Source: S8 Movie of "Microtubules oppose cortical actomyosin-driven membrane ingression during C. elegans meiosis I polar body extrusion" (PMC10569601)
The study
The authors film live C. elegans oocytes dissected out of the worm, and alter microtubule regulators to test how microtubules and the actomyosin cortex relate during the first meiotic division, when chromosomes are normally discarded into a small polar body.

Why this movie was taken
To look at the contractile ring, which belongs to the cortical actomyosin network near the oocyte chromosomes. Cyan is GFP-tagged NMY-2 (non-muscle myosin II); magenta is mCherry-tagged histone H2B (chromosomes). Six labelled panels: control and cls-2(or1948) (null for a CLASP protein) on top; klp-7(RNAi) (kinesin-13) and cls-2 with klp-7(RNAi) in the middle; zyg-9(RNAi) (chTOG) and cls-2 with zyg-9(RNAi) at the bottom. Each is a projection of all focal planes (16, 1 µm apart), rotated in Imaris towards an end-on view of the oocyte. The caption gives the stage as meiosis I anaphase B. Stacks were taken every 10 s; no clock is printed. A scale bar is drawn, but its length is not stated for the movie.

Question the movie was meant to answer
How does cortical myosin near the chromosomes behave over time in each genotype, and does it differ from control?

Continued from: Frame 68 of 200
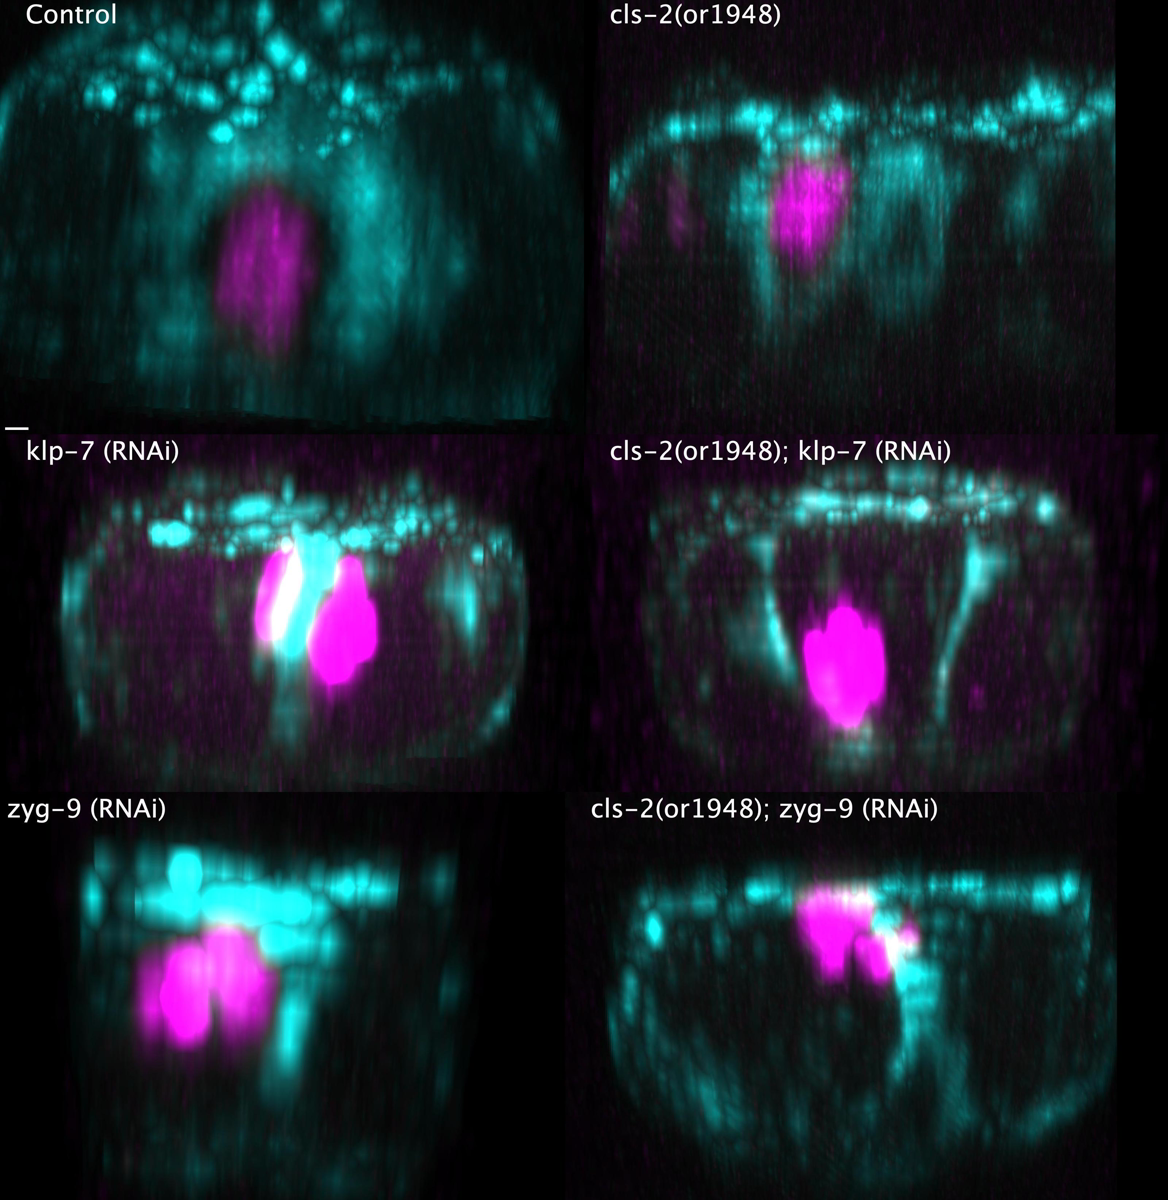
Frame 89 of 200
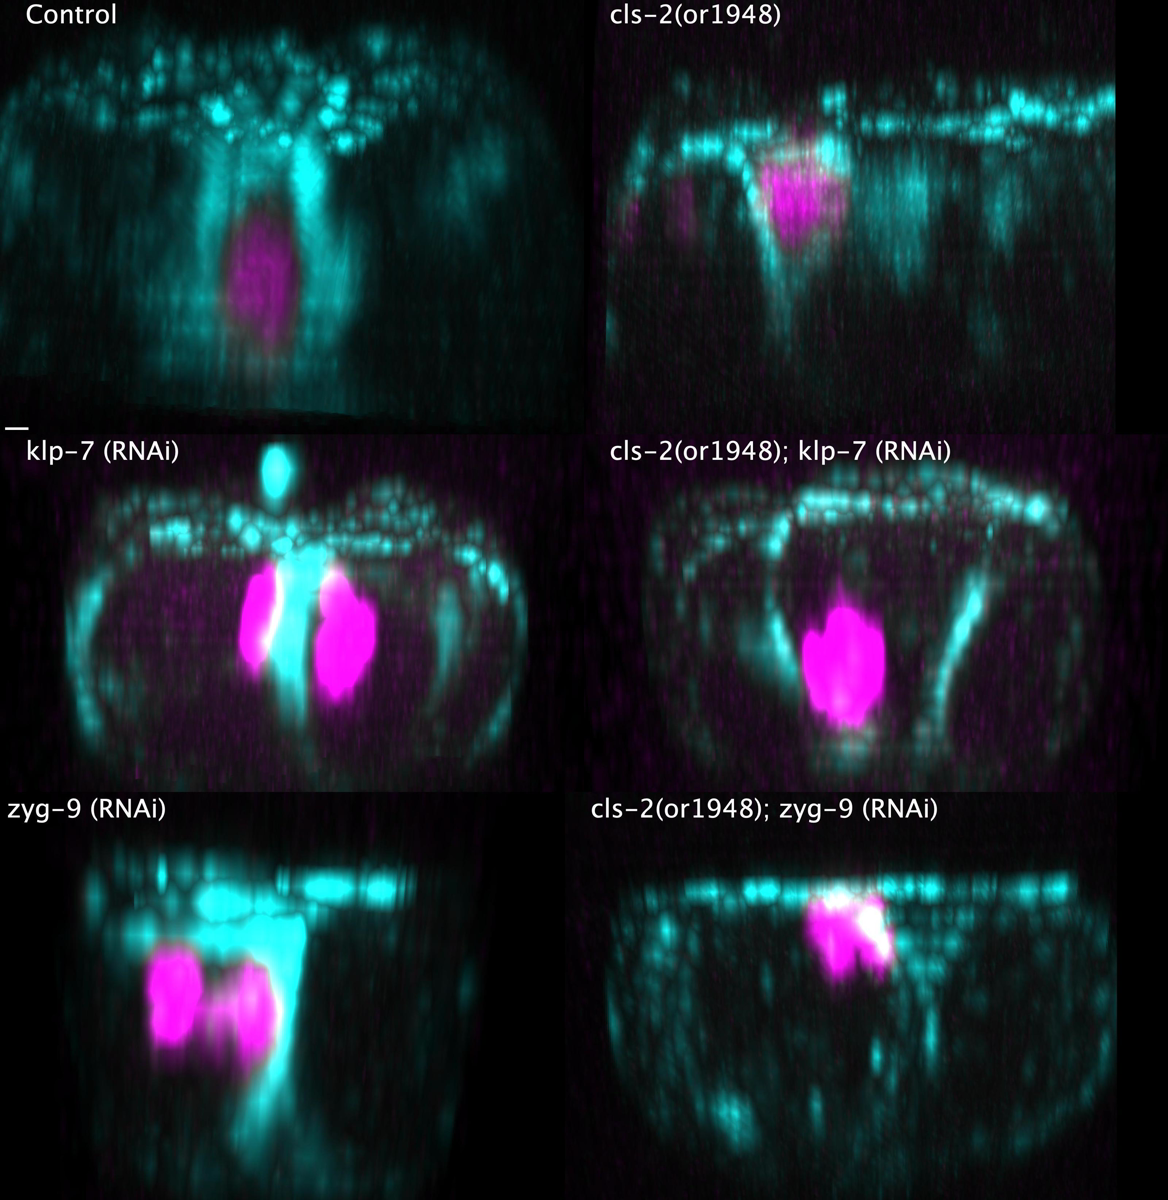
The control ring is tightening. Its diffuse NMY-2 halo draws in first on one side, then the other, becoming two walls that hug the narrowed chromosome mass, with fainter signal beyond its far end. Seen end-on, paired walls whose spacing falls by roughly 40% support constriction around the chromosomes, though full closure is still unproven.

In cls-2; zyg-9, myosin loses its continuity instead. The curved band thins and breaks into puncta while the outer lobe merges back into the cluster, so this furrow has not divided the chromosomes.

The zyg-9 chromosomes resolve into two masses linked by fainter chromatin, possibly lagging chromosomes. The side wedge fuses with thick myosin near the surface into one strong band. It appears beside both masses, which could be a misplaced furrow or one side of a ring passing between sets that overlap along our line of sight. In cls-2, streaks similarly condense into one sharp, one-sided fold.

The klp-7 wedge stays between the sets, overlapping one less as the gap widens. Both cls-2; klp-7 arcs strengthen around an unchanged, undivided mass, as two sides of a large incomplete ring would.

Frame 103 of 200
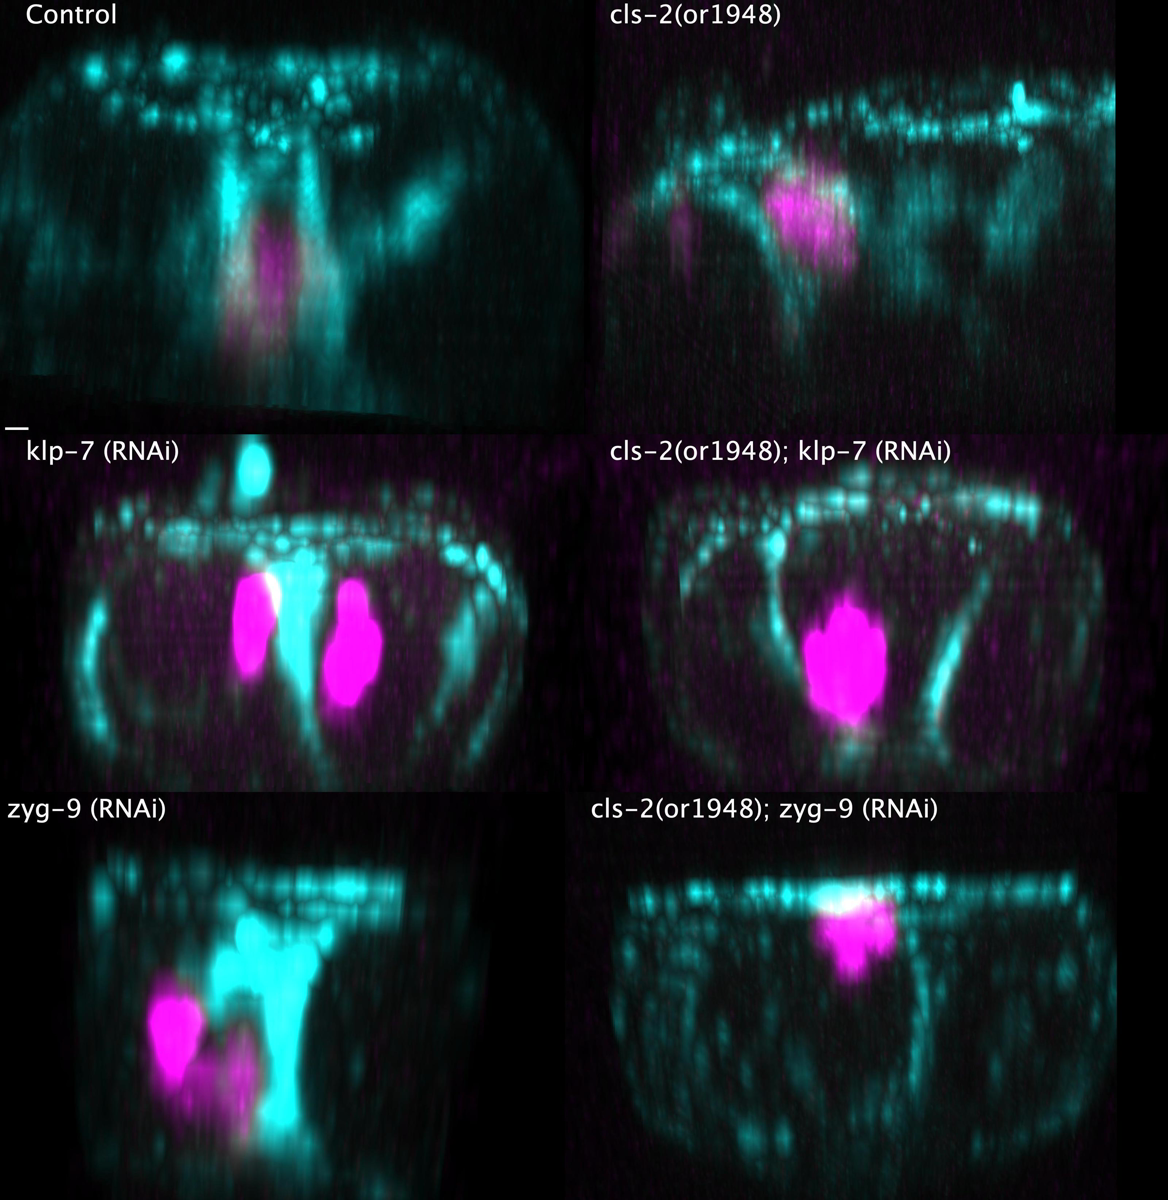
Myosin contraction is now strongest in zyg-9, where NMY-2 around the chromosomes gathers from a broad layer into a compact, thick mass while the outer cortex dims. One thick prong runs beside the fainter chromosome mass, and a shorter one turns in toward the gap between the two masses, so the prongs could be two sides of a tilted ring. Both masses move away from the near surface, perhaps pushed by this ingression; it is a real displacement, because the surface itself stays put.

The control walls thin and come about a fifth closer, consistent with continued constriction, and myosin now overlaps part of the chromatin, which no longer narrows. A separate side streak appears, probably a shallow furrow away from the ring. The klp-7 wedge lengthens in depth as the two sets part further.

In cls-2; zyg-9, puncta realign into a thin line beside the now single cluster, under bright myosin where the cluster meets the near surface, so contractility is still reorganising. The sharp cls-2 fold spreads and weakens, suggesting an unstable furrow. The cls-2; klp-7 arcs largely persist around undivided chromosomes.

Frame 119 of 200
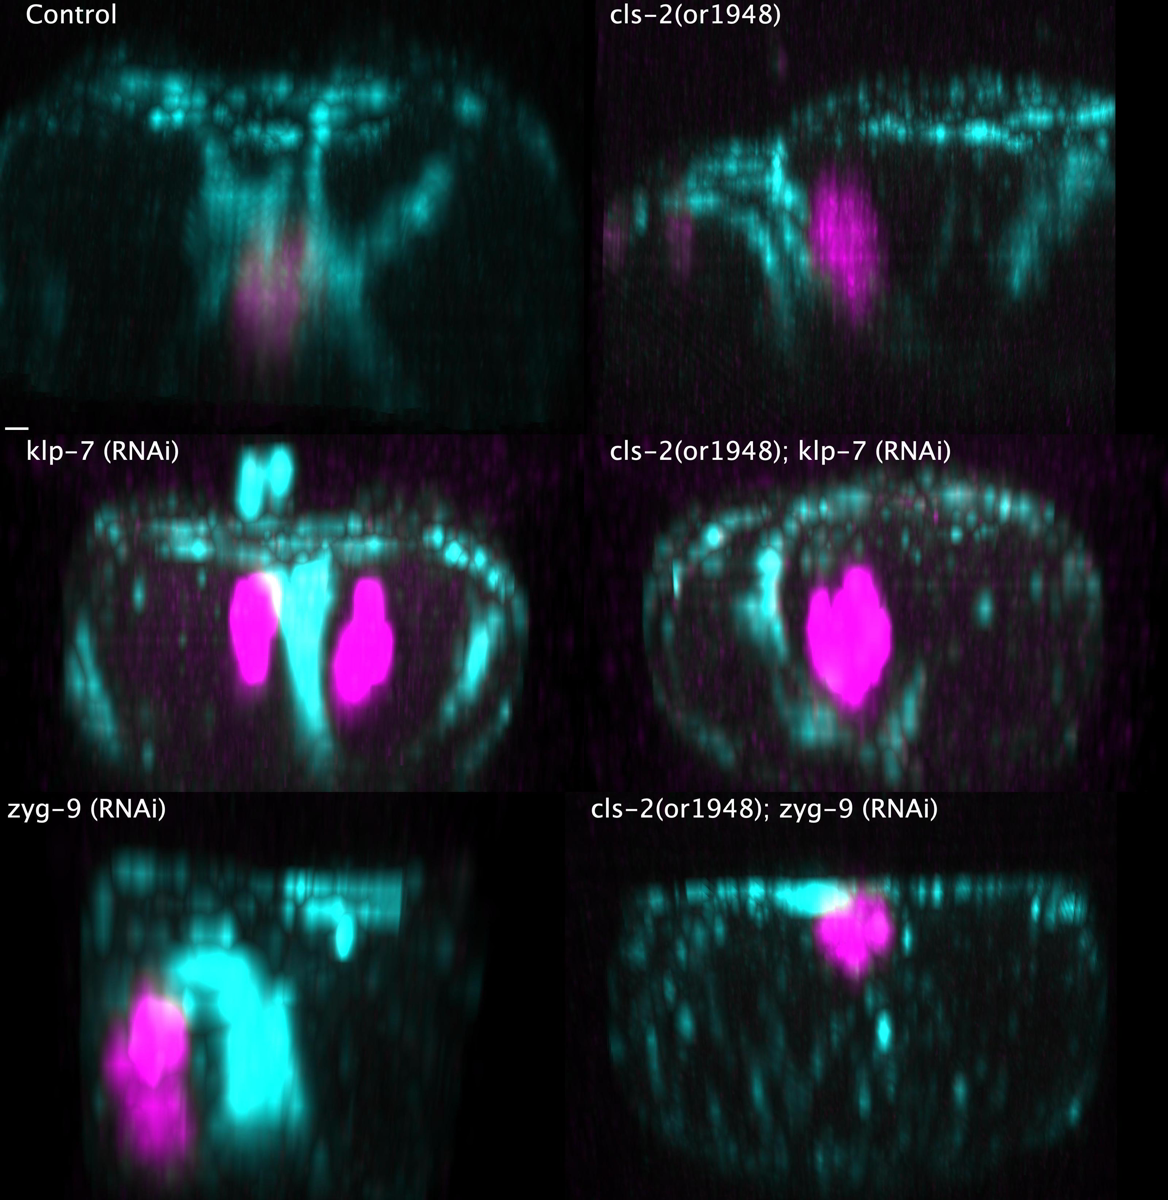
Myosin-driven furrows are now letting go in several mutants, while the zyg-9 contractile structure gathers into one body. In zyg-9, NMY-2 separates from the near surface and rounds into a thick arch, one end touching the brighter chromosome mass. It may still join the polar cortex, which faces us. The fainter mass shifts beneath the brighter one, so both lie on the same side of the thick prong. That favours a tilted ring slipping past the chromosomes rather than dividing them, though projection limits this.

In cls-2; klp-7, one long arc abruptly collapses to a remnant and the other shortens and thickens, breaking up the partial ring. The undivided mass moves toward the near surface and becomes cleft, perhaps as compression eases. The cls-2; zyg-9 line breaks into puncta again, and its cap slides partly off the cluster. In cls-2, chromosomes elongate along the optical axis as myosin splits into streaks beside them.

Control myosin fills in between its walls: signal over the chromosomes rises from about a fifth to most of the wall brightness, consistent with the constricting ring now lying across the chromatin. The klp-7 wedge persists between separated sets.

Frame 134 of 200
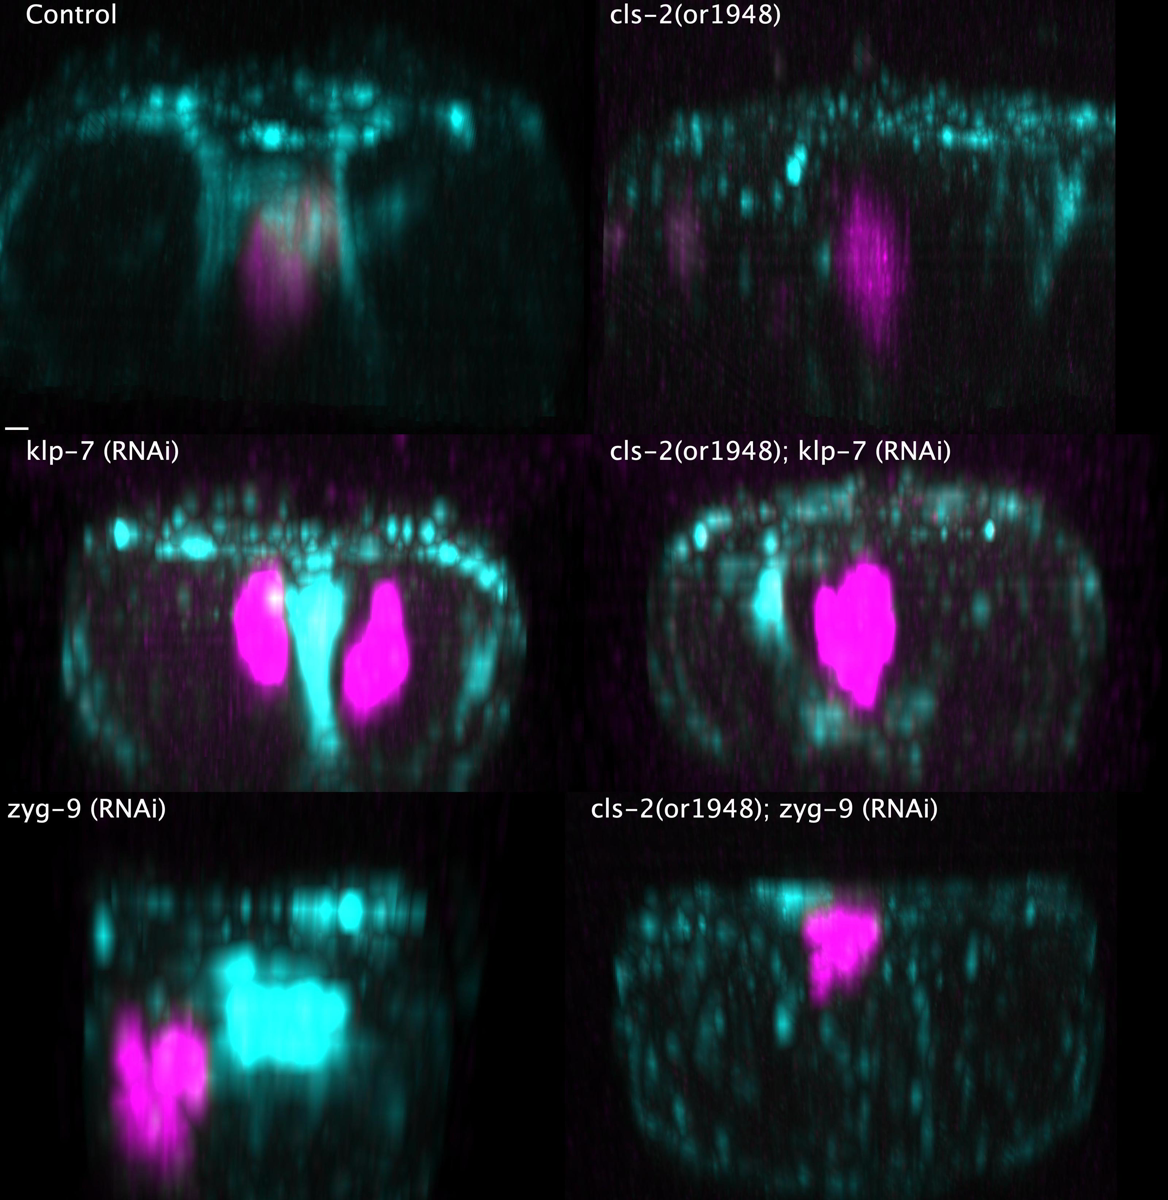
Contractile myosin is now contracting off to one side in zyg-9 and disassembling in cls-2, so neither furrow divides its chromosomes. The zyg-9 arch retracts its far end and condenses into a compact block, opening a gap from both chromosome masses, which now sit side by side. This strengthens the idea that a ring closed beside them, although a ring seen obliquely remains possible.

In cls-2, the streaks first merge into one thin line beside the chromosomes, then break into puncta as the dip in the near surface flattens, indicating furrow regression. The surviving cls-2; klp-7 arc shortens beside its undivided mass. In cls-2; zyg-9, the myosin cap fades while the single cluster elongates.

The control side furrow also relaxes. A band of myosin now spans the space between the flanking walls and covers one end of the chromatin, while the walls themselves straighten and do not draw closer. The band is the better candidate for the constricting ring, and the walls may be the furrow leading to it. Anillin normally converts such rings into tubes [PMC7571700], which may also contribute. The klp-7 wedge remains between separated sets as its side folds weaken.

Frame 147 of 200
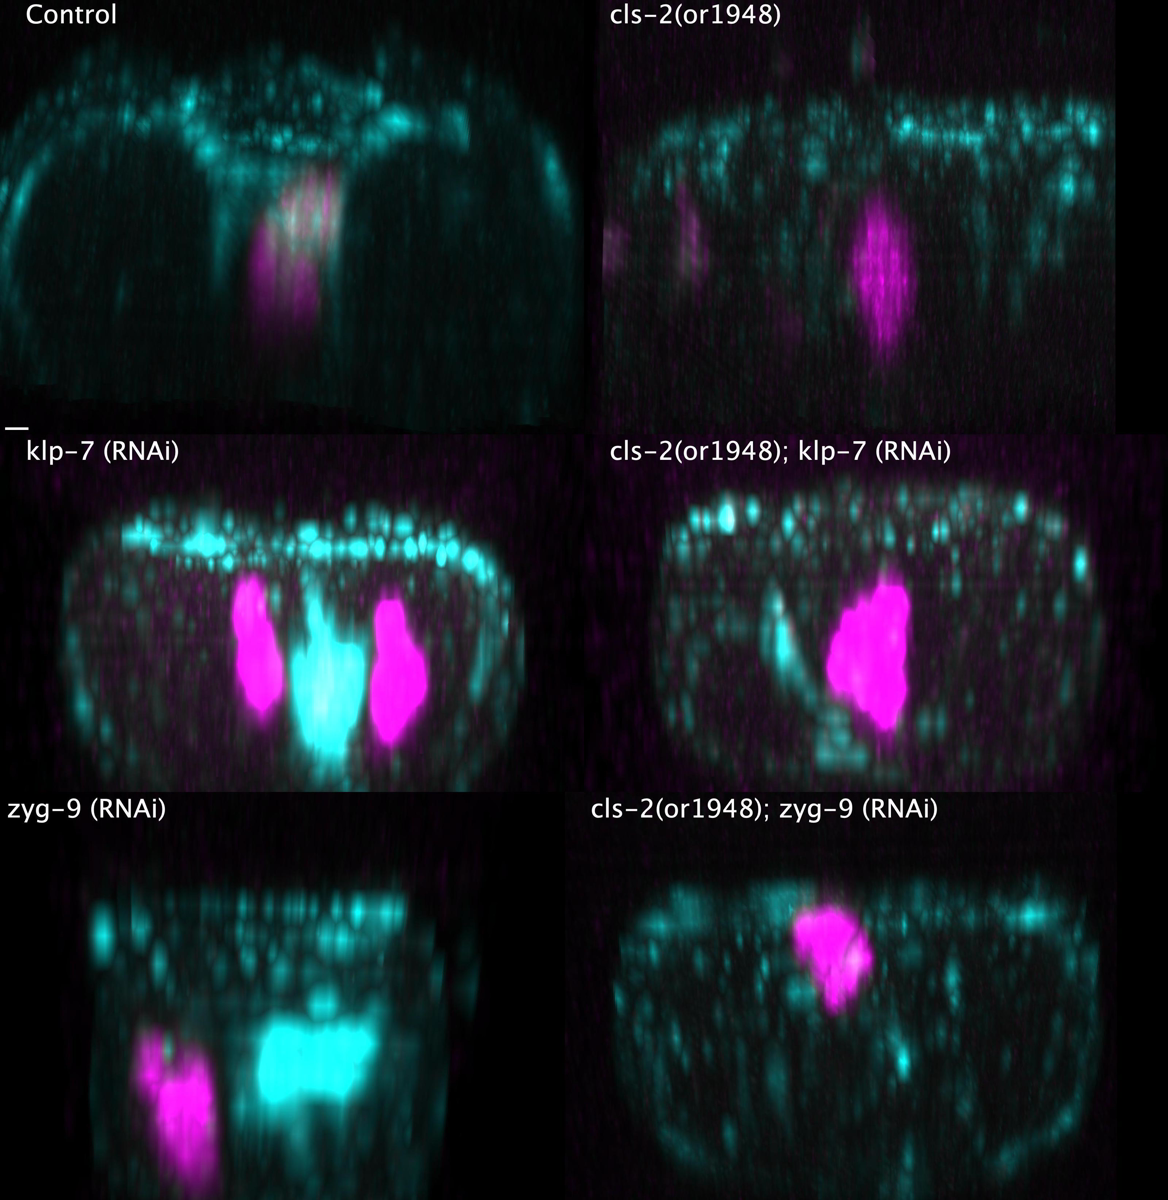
The klp-7 contractile structure now condenses between two separated chromosome sets, the closest any mutant here comes to dividing them. Its NMY-2 wedge holds its shape at first, loses its far tail, then abruptly thickens into a block with only a narrow link to the near surface. The flanking sets become more parallel and reach their widest separation so far, about a fifth more than at the start of this interval. This fits a ring closing between them, though neither closure nor membrane scission is resolved.

The zyg-9 myosin block loses the knob facing the near surface and moves away from it, as do the chromosomes. The gap beside them widens and the two masses become one large mass with a small lobe, further supporting closure beside the chromosomes.

Control walls lose their far ends, leaving a shorter funnel closer around the chromatin, consistent with late constriction or tube remodelling. In cls-2, a distant side fold briefly lengthens, then breaks into puncta. The remaining cls-2; klp-7 arc thins into a line angling past one end of its undivided mass. The cls-2; zyg-9 cap spreads and dims over one cluster, with no furrow.

